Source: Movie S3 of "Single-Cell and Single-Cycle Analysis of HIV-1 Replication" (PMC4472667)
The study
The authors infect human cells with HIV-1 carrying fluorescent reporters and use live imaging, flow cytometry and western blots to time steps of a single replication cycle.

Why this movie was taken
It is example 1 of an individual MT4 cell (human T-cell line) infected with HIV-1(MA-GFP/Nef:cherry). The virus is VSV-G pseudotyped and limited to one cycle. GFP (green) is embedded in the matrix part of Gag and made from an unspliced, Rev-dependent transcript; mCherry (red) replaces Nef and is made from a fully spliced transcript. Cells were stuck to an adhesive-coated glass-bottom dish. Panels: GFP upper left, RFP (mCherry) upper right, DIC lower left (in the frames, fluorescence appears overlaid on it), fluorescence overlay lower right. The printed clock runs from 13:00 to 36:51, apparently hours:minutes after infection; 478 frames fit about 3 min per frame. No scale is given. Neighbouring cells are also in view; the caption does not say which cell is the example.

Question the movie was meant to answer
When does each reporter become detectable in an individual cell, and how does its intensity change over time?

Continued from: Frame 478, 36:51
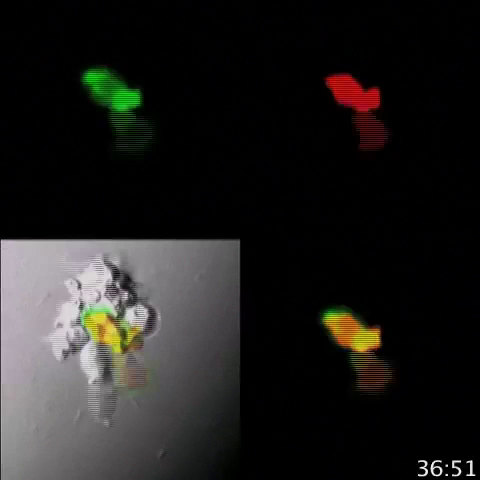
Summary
HIV-1 expression proceeds in two phases. Fully spliced transcripts, here encoding mCherry in place of Nef, leave the nucleus unaided. Unspliced Gag transcripts must wait for Rev, so MA-GFP marks the late phase. One MT4 cell showed both. It was dark from 13:00, while reverse transcription, integration or weak early transcription were presumably under way. mCherry appeared at 19:30 and rose steeply until about 21:30, as expected if Tat amplified transcription, then more slowly. MA-GFP became barely visible at 21:30, was strong by 25:00 and brightened further until 28:00. mCherry spread through the cell, whereas MA-GFP avoided a probable nucleus and outlined thin sheets, consistent with cytoplasmic and membrane-bound Gag. From 28:00 to 36:51 the cell repeatedly polarised, collapsed, reversed and crawled among its neighbours, probably through actin-driven protrusion and cortical contraction, without visible death. Neighbours also moved, and at least one very probably divided, but none became clearly positive, so they were uninfected, silent or below detection.

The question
The movie answers the question partly. Timing is clear for one cell: mCherry is first visible at 19:30 and unmistakable by 20:30; MA-GFP is barely visible at 21:30 and clearer from 22:06. Relative to their 27:00–29:00 levels, mCherry reaches half at about 21:20 and MA-GFP at about 24:20. The order is not a property of the fluorophores: in the study's other example movies Nef's reporter again precedes Gag's by about 3 h with the same colours and by about 2 and 3 h with the colours swapped. Rev dependence is therefore the better explanation, though maturation and detection limits still affect the exact gap. After about 24:00 for mCherry and 26:00 for MA-GFP, the brightest regions sit at the display ceiling. Whole-cell displayed signal nevertheless drifts upward, mCherry by roughly three quarters between 28:00 and the last hour and MA-GFP less. Spreading of the cell could produce this, so neither a plateau nor continued synthesis is shown. In the second cell with the same reporters, both signals were still rising at its end, near 36:45. The dimmer reporters at 36:51 are not evidence of decline. Raw, whole-cell integrated intensities would be needed.

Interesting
First, MA-GFP forms a pole at 31:18 but a ring at 34:24. After 28:00, the sheet opposite the pole lay within 60° of the move the cell had just made in about half of six-minute steps, and opposite to it in about a tenth, as a rear pole would. Yet the layout did not predict the next move. In other T cells Gag stays in the uropod for almost 30 minutes of migration, needs nucleocapsid-driven clustering, and does so without Env or contact (PMC2965768). Here the pole often breaks up sooner. I favour transient uropods plus thick cytoplasm shifting around the nucleus, with moderate confidence. Confocal imaging with nuclear and uropod markers, plus Gag mutants that cannot bind membrane or cluster, would test this.

Second, the cell keeps repolarising about 17 hours after mCherry appears. In other work Nef inhibits T-cell migration by disturbing cofilin and actin (PMC4594015), so its absence here may preserve motility. The behaviour is clear; the cause is speculative. Tracking matched cells with and without Nef, alongside uninfected cells, would test it.

Third, the positive cell did not divide from 19:30 to 36:51, while a dark neighbour rounded at about 21:30 and had become two cells by 23:24. Conditions therefore allowed division. Vpr, if this virus encodes it, could arrest infected cells in G2. My confidence is low, because one cell might not divide in 17 hours anyway. Cell-cycle reporters with Vpr-positive and Vpr-deleted viruses would distinguish these.

